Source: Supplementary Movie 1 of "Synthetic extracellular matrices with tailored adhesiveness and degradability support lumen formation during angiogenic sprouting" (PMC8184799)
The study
The authors use a microfluidic device in which two parallel channels run through a synthetic dextran hydrogel. One (the parent channel) is lined with human umbilical vein endothelial cells (HUVECs); the other is the growth factor source channel. The cells are induced to sprout into the gel, whose adhesive ligand and protease-cleavable crosslinker can be varied.

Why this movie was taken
It is a perfusion test after 21 days of induced sprouting. The gel is dextran vinyl sulfone with 12 mM CGRGDS adhesive peptide and 25.2 mM high-degradability crosslinker. Curved needles were used to bring the channels to about 330 µm apart. Cyan: F-actin (how it was labelled for this movie is not stated). Yellow: 1 µm fluorescent beads, added to the growth factor source channel. Single panel, confocal, described as a projection; the frames do not label which side is which channel. The printed clock runs from 0 to about 1 min 50 s. Scale bar 100 µm.

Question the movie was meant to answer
Where are the beads relative to the cell structures in the gel, and how, if at all, do they move over time?

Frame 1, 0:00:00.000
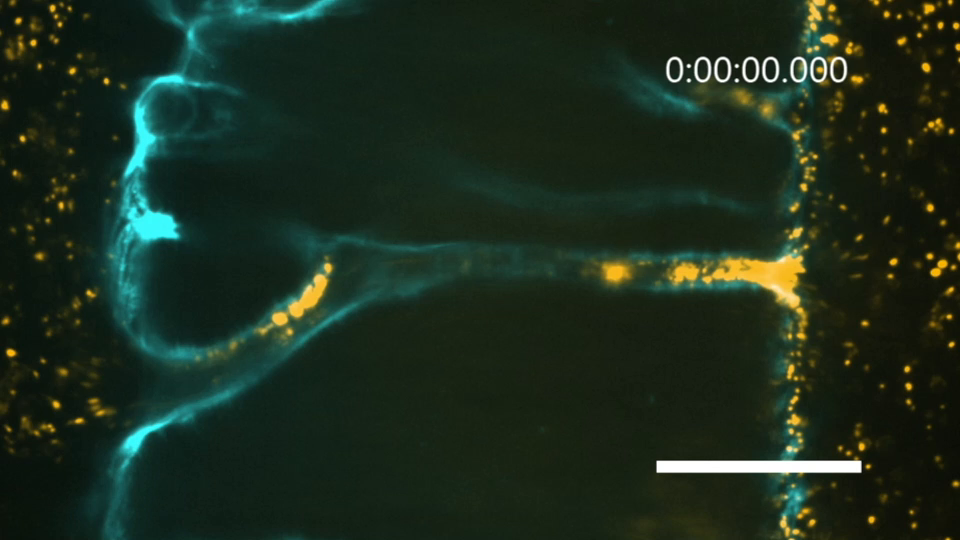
Endothelial cells have built a multicellular tube across the gel, joining the two channels about 330 µm apart. In this kind of culture, HUVECs follow a growth factor gradient out of the parent channel, gripping the RGD ligand and cleaving the crosslinker with proteases. Followers stay attached behind the leading cells, and the strand hollows into a lumen. The 1 µm beads test whether that lumen is open from end to end: they should be far too large for the gel's mesh, so they need a cell-lined path or a defect in the gel.

Here F-actin outlines two walls with a bead-filled space between them, as expected of a lumen. The tube is roughly 20 µm wide near the straighter channel edge and flares into a broad mouth at the other. Beads are packed at the narrow mouth, thin out in mid-tube and reappear along one wall of the flare, while the surrounding gel is almost free of them. The packed side is probably the source channel and the actin-rich side the parent. F-actin also lines the presumed source edge, so cells have probably spread there. Beads already lie in both channels, which suggests earlier passage, but one frame cannot show flow or exclude another route.

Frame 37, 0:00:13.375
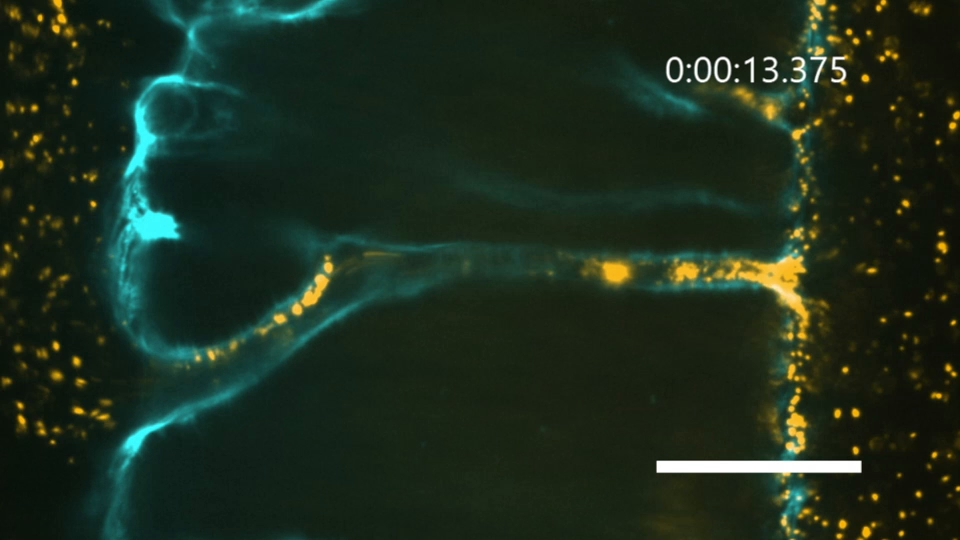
Fluid is already being drawn from the presumed source channel into the endothelial tube, past beads that have lodged on its lining. Averaged over the first 12 s, free beads beside the narrow mouth drift inward by about 15–17 µm per 1.1 s scan, those farther along the channel by only 7–10 µm, and those nearest the opening smear into short streaks fanning around it. Fluid that speeds up as it converges is what a small, open inlet would produce. In the presumed parent channel, beads drift up the channel, away from the flare. Faint curved streaks lie where the tube widens in many of these scans, so beads probably also move fast inside the lumen.

At 13 s the plug shows gaps, the row in the flare thins and more beads brighten along the source wall, all within one scan and without the beads changing places. A change of focal plane explains that better than loosened beads. The F-actin walls hold their shape, so the trapped beads sit in a stable tube. No bead is followed from end to end.

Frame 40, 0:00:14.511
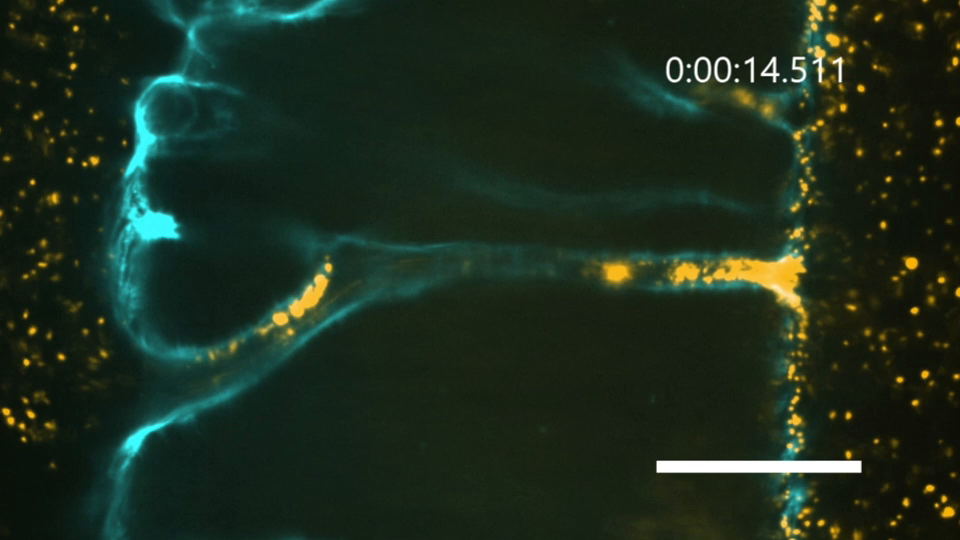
Beads held in the endothelial tube stay put, while fluid still moves free beads in both channels. Within about a second the plug at the narrow mouth looks solid again and the row in the flare regains its brightness. The large clump farther along the tube holds its place, and beads on the source wall keep their positions but look smaller and dimmer. Every trapped group reverts at once to its appearance before 13 s, as expected of a focus shift and not of beads breaking loose and repacking. The beads therefore seem firmly lodged on the lining or wedged together.

Free beads in both channels have changed arrangement. Three near the source wall, below the mouth, appear to have moved 2–3 µm closer to it, slow drift toward the wall in the same sense as the inflow seen in the first 12 s. The streaks where the tube widens are fainter now, probably beads passing too fast to resolve. The F-actin walls are unchanged, and through-passage of a single bead remains unproven.

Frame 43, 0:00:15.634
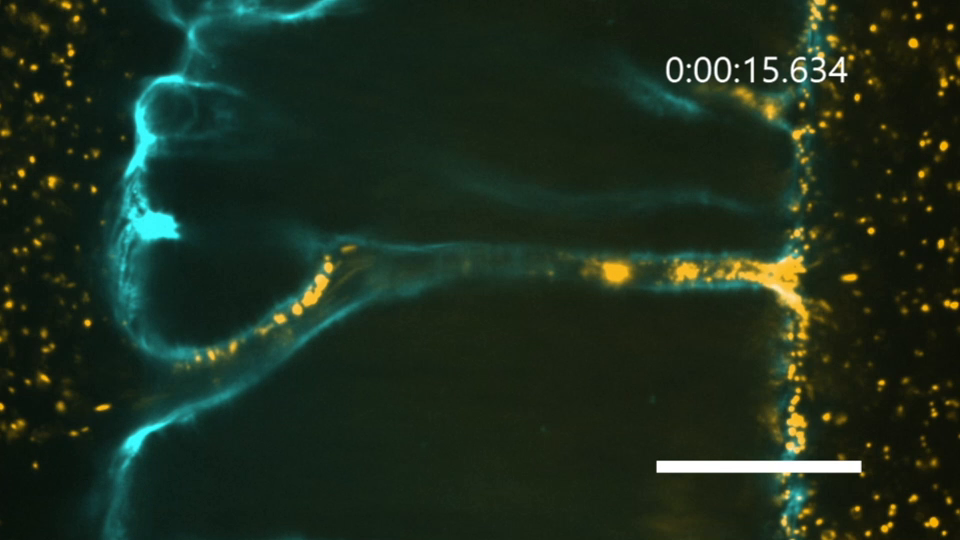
Fluid is still running along the axis of the endothelial tube, judging by free beads near both ends. In the source channel, a bead facing the narrow mouth is drawn out in line with the tube, and short streaks fan from the mouth's lower lip. In the parent channel, a bead just outside the flare is also elongated, while many beads elsewhere stay round. Faster flow near the two openings would do this. A streak has no arrowhead, so these add speed and alignment to the inward drift already seen and do not settle direction by themselves.

The held beads again look as they did at 13 s: a gappier plug, a thinner row in the flare and larger spots on the lower source wall. That exact recurrence points to a focus shift, not repeated loosening. A short bright bead at the throat of the flare, beside the upper wall, was absent a scan earlier; it is probably travelling slowly close to the lining, where drag is greatest. The large clump and the F-actin walls hold still, so the lining appears stable under this flow.

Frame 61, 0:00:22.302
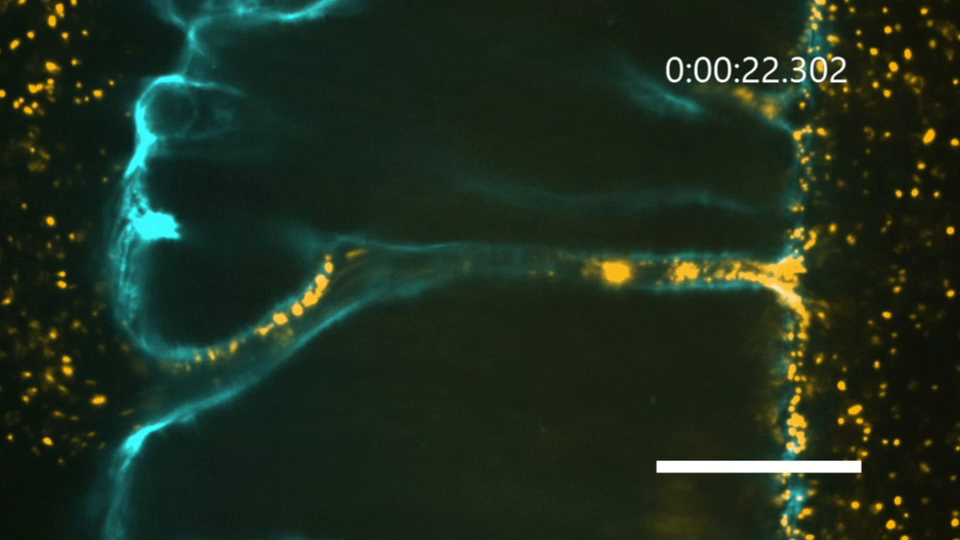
Fluid is flowing from the presumed source channel into the endothelial tube, and individual beads now show it. One probable track runs from about 82 to 33 µm from the narrow mouth between 17.8 and 21.1 s, its steps lengthening from 13 to 15 to about 22 µm per scan. Another bead closes from about 51 to 26 µm between 20 and 22.3 s, its second step nearly twice the first; it smears at 21 s and reaches the wall beside the mouth by 22 s. Identities between frames are inferred, but convergence with acceleration is what an open, draining lumen would produce. Random drift would not.

The packed beads keep their places, so the plug is probably leaky, with fluid threading between or around it. Curved streaks at the throat of the flare, and others farther out along the flare's lumen at 18 and 20 s, suggest that flow continues beyond it. No bead is followed through the whole tube, so end-to-end passage is still inferred. The F-actin walls hold their shape, and the surrounding gel shows no new bead leak.

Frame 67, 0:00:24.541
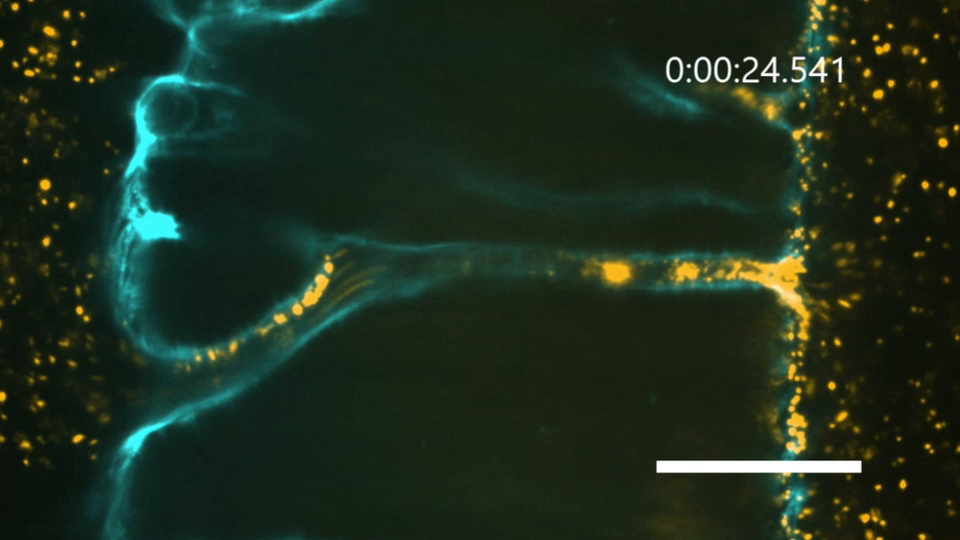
Fluid is still draining from the presumed source channel toward the endothelial tube, now with several beads pointing the same way. On the side of the source channel above the narrow mouth, a handful of recognisable beads shift together over each roughly 1.1 s step, about 12–15 µm down the channel and in toward the tube wall. Such shared drift is flow, not diffusion, although part of it may be ordinary flow along the channel. Close to the mouth, beads smear into streaks fanning around it, as expected where fluid speeds up into a small opening.

Beyond the packed beads, several parallel curved streaks now run through the throat of the flare, following the bend of its wall beside the lodged row. These are probably beads moving fast within the open lumen, strengthening the case for a leaky plug. Elongated beads outside the flare at 23 s fit outflow into the parent channel, but no bead is tracked across. The lodged beads and F-actin walls stay unchanged.

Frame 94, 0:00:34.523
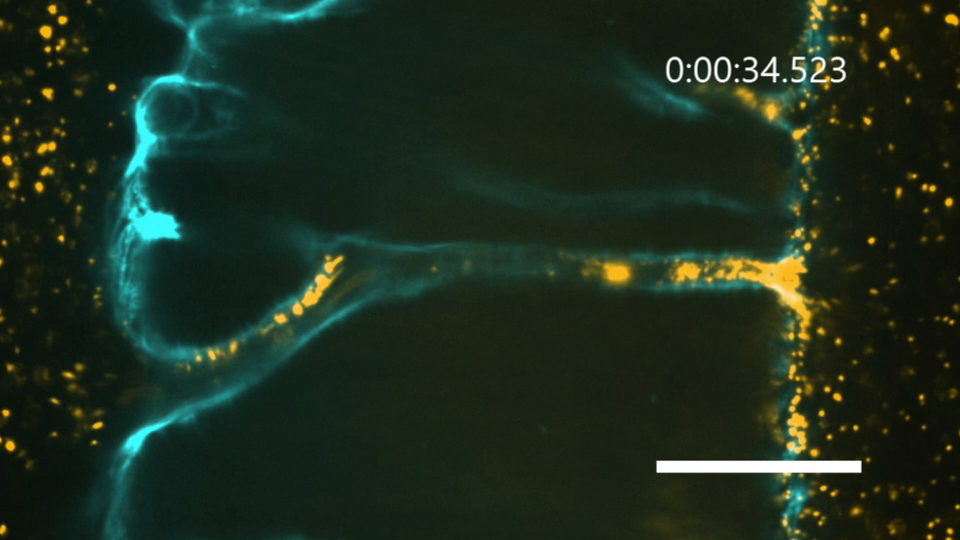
The endothelial tube catches a travelling bead on its lining, direct evidence that beads move within the lumen between the clump and the flare. At 27.8 s a single bead appears about 90 µm beyond the large clump and about 50 µm short of the lodged row, where none lay before, and it then stays fixed through 34.5 s. Given the inward drift on the source side, it probably slipped past the plug and clump before sticking, although its arrival was too fast to see.

Flow probably also continues right out through the flare. A bead smears into a streak just outside the lower lip at about 28 s, and faint streaks lie along the axis of the open mouth at about 29 and 31 s. They come and go from scan to scan, as expected of single beads crossing too fast to resolve, but they do not show direction.

The row and plug hold their places. Beads in a short actin-bordered opening higher on the source wall also stay put, without streaks, perhaps because it is a dead end. The F-actin walls keep their shape and the gel stays nearly bead-free.

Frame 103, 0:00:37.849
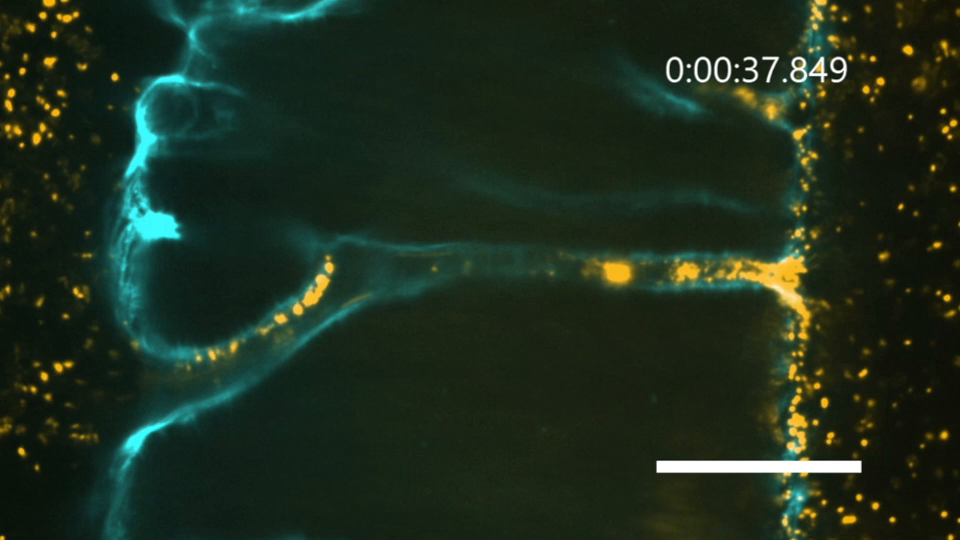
Fluid is probably still leaving the endothelial tube through its flare, and beads in the presumed parent channel show a shared direction. Several recognisable beads there, in the stretch above the flare's mouth, shift up the channel at each roughly 1.1 s step, about 15–25 µm in total. One close to the actin-lined wall does the same. Matching beads between frames is inferred, but steady, shared drift past a fixed wall is flow, not diffusion. It runs away from the mouth, as expected if outflow turns along the channel after emerging. A pressure difference along the parent channel itself would look the same, since beads below the mouth are too ambiguous to follow.

Within the throat, curved streaks are clearest at about 36.8 s, and a short one lies along the lower wall at 37.8 s, so fast beads still cross the open lumen. The row's innermost end looked forked at 34.5 s and single again at 37.8 s, most simply because a passing bead lay against it for that scan; the lodged beads themselves have not moved. The plug, the bead caught in mid-tube and the F-actin walls are unchanged, and no bead is followed end to end.

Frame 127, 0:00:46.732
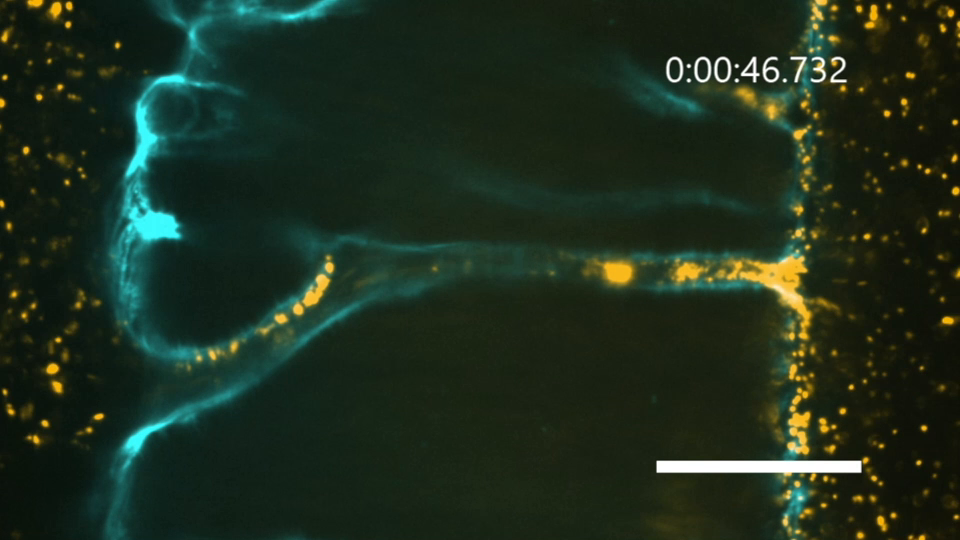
The endothelial tube is probably still drawing fluid from the presumed source channel, at a roughly steady rate. Beads out in that channel stay round, but within about 15–35 µm of the narrow mouth they smear into streaks that point back at it from different sides: straight out at about 43 s, from above at 44.5 s and along the lower lip at 46.7 s. Streaks lined up on one opening suggest a sink, where fluid speeds up as it converges. Flow along the channel alone would leave them parallel to the wall. They lack arrowheads, so inflow still rests on the earlier drift.

Curved streaks lie in the flare's throat in nearly every scan, clearest at about 41 s, so the lumen beyond the packed beads probably still carries flow. The plug, large clump and lodged row hold their places and the plug does not visibly grow, so most arriving beads probably slip through or past it. The F-actin walls are unchanged and the gel shows no new leak. End-to-end passage of a single bead remains unseen.

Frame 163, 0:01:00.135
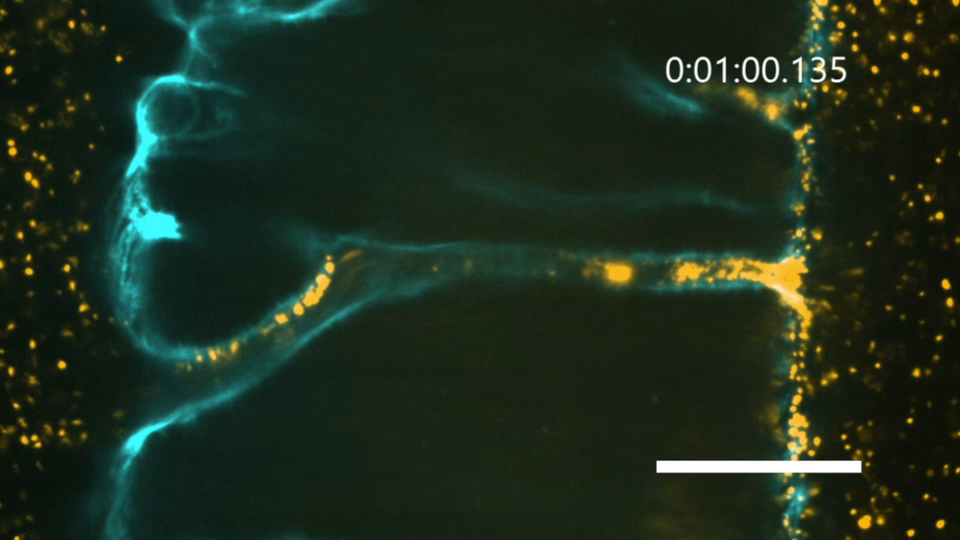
The endothelial tube appears to be in steady perfusion, with fresh beads passing while the trapped ones stay put. Streaks keep forming at the narrow mouth, along its lower lip at about 49 and 58 s and straight out at 53 s. Curved streaks lie in the flare's throat throughout the interval, several at once at about 53 s, so the lumen past the plug probably still carries fluid.

The throat streaks bend alongside the lodged row, and that row sits on the wall facing the tube's axis, where fluid coming from the source side must turn. Beads would probably touch and stick to the lining there, which weakly supports source-to-parent flow; the pattern alone cannot prove it.

Neither plug nor row visibly grows, so net capture is probably slow. The F-actin walls hold their shape; endothelial cells usually remodel under flow over hours. No new gel leak appears, and no single bead is followed across.

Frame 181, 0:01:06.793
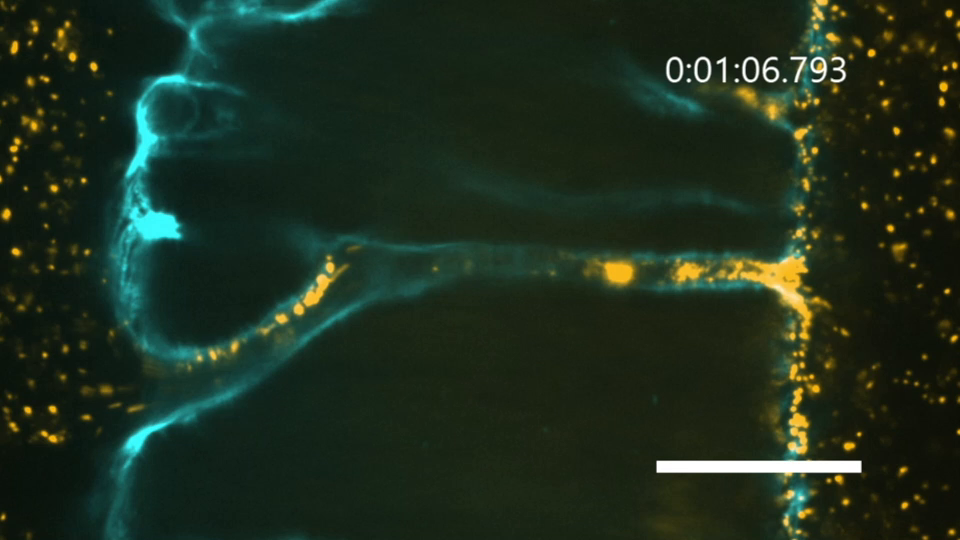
The endothelial tube is probably delivering beads into the presumed parent channel, where a slow current carries them off. Streaks cross the flare's open mouth near its lower lip at about 61 and 66 s, and several lie together along the tube's axis by 66.8 s, while beads farther out stay round, as expected of a jet slowing into a wider space.

Above the mouth, one bead can be followed from 63 to 67 s, moving up the channel at about 8 µm/s; another nearer the actin-lined wall goes roughly half as fast, the drag expected of flow past a fixed lining.

Beads fill this channel above the lower lip, but the stretch below is almost empty. That fits bead-free fluid arriving from below and collecting beads at the outlet, the best support yet for source-to-parent flow, though no bead is followed across. Throat streaks recur, clearest near 64.5 s; lodged beads and F-actin walls are unchanged.

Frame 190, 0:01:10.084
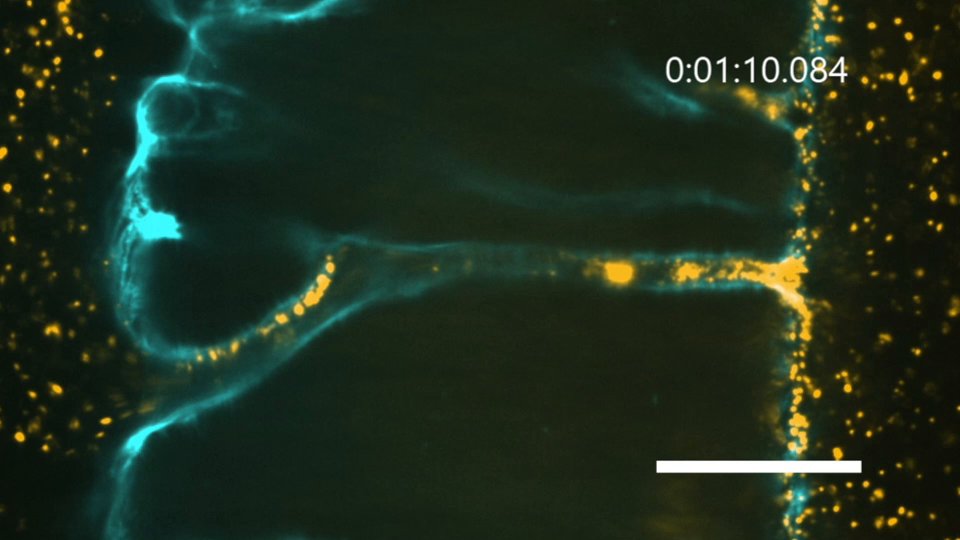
The endothelial tube is still drawing fluid from the presumed source channel, at about the pace seen at 24 s. Two neighbouring beads above the narrow mouth appear to shift together by roughly 15 µm between 66.8 and 67.9 s, diagonally down the channel and in toward the mouth. Neither can be identified by 69 s, when streaks appear straight out from the mouth, as expected if beads speed up near the opening and blur. That steady draw suggests the trapped beads are not sealing the lumen.

Downstream, the streaks at the inner end of the lodged row and outside the flare's mouth at 66.8 s have gone by 70.1 s, with faint ones along the flare's lumen around 69 s. They are probably passing beads, not newly captured ones. The parent channel below the lower lip stays almost bead-free, still consistent with outflow being swept upward. Lodged beads and F-actin walls are unchanged, and no bead is followed across.

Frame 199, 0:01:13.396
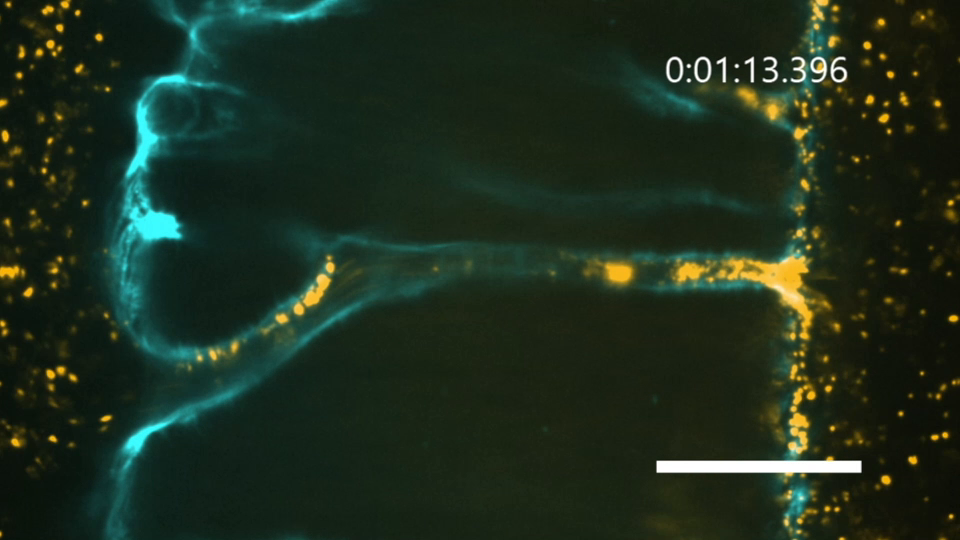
The endothelial tube is probably still carrying fluid at both ends, and at about 71 s the evidence coincides. Streaks point straight out from the narrow mouth in the same scan that shows a bright curved streak in the flare's throat. Both fade by 72.3 s, and by 73.4 s mouth streaks return with fainter ones in the throat. That timing shows the plug and the lumen beyond it carrying fast beads together, but these are probably different beads, since none is seen between the two places.

On the source side, a small group of round beads about 30–45 µm above and outside the mouth at 70 s is gone one scan later, probably drawn in and blurred, though leaving focus would look the same. Farther up, one bead seems to drift only about 12 µm down and slightly inward over 2.2 s. Slow far away and fast near the opening is what a draining lumen predicts.

The lodged beads and F-actin walls are unchanged, and the gel shows no new leak.

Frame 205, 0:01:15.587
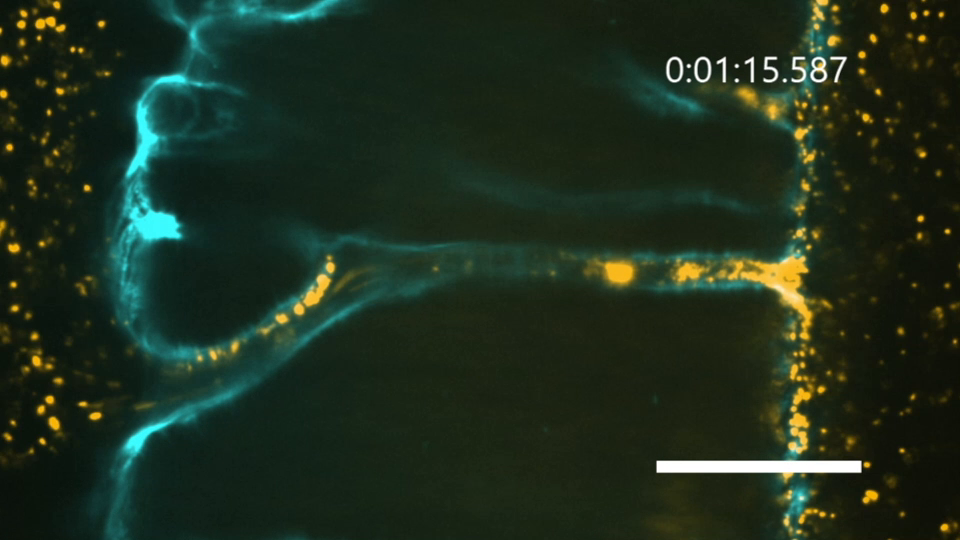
The endothelial tube carries fast beads at its inlet, throat and outlet in the same two scans, so the whole path is probably running at once. At 74.5 s streaks fan from the narrow mouth, several curved streaks lie in the throat, and large beads already sit outside the flare. At 75.6 s the mouth streaks have largely faded, while a streak lies inside the flare's opening and shorter, fatter ones just outside it. Bead arrivals at the different places keep no fixed order, so these are better read as separate beads in one continuous flow than as a single group crossing.

The throat streaks are long, while beads just outside the flare, which step roughly 20 µm per scan, stay almost round. Speed inside the lumen must therefore be many times that in the channel, as expected where flow spreads from a narrow tube into a wider space; scans 1.1 s apart are too coarse to time a crossing.

Above the mouth, a bead near the lining climbs about 7–8 µm over 2.2 s, matching the slow current seen earlier; the stretch below stays sparse in beads. The lodged beads and F-actin walls are unchanged.

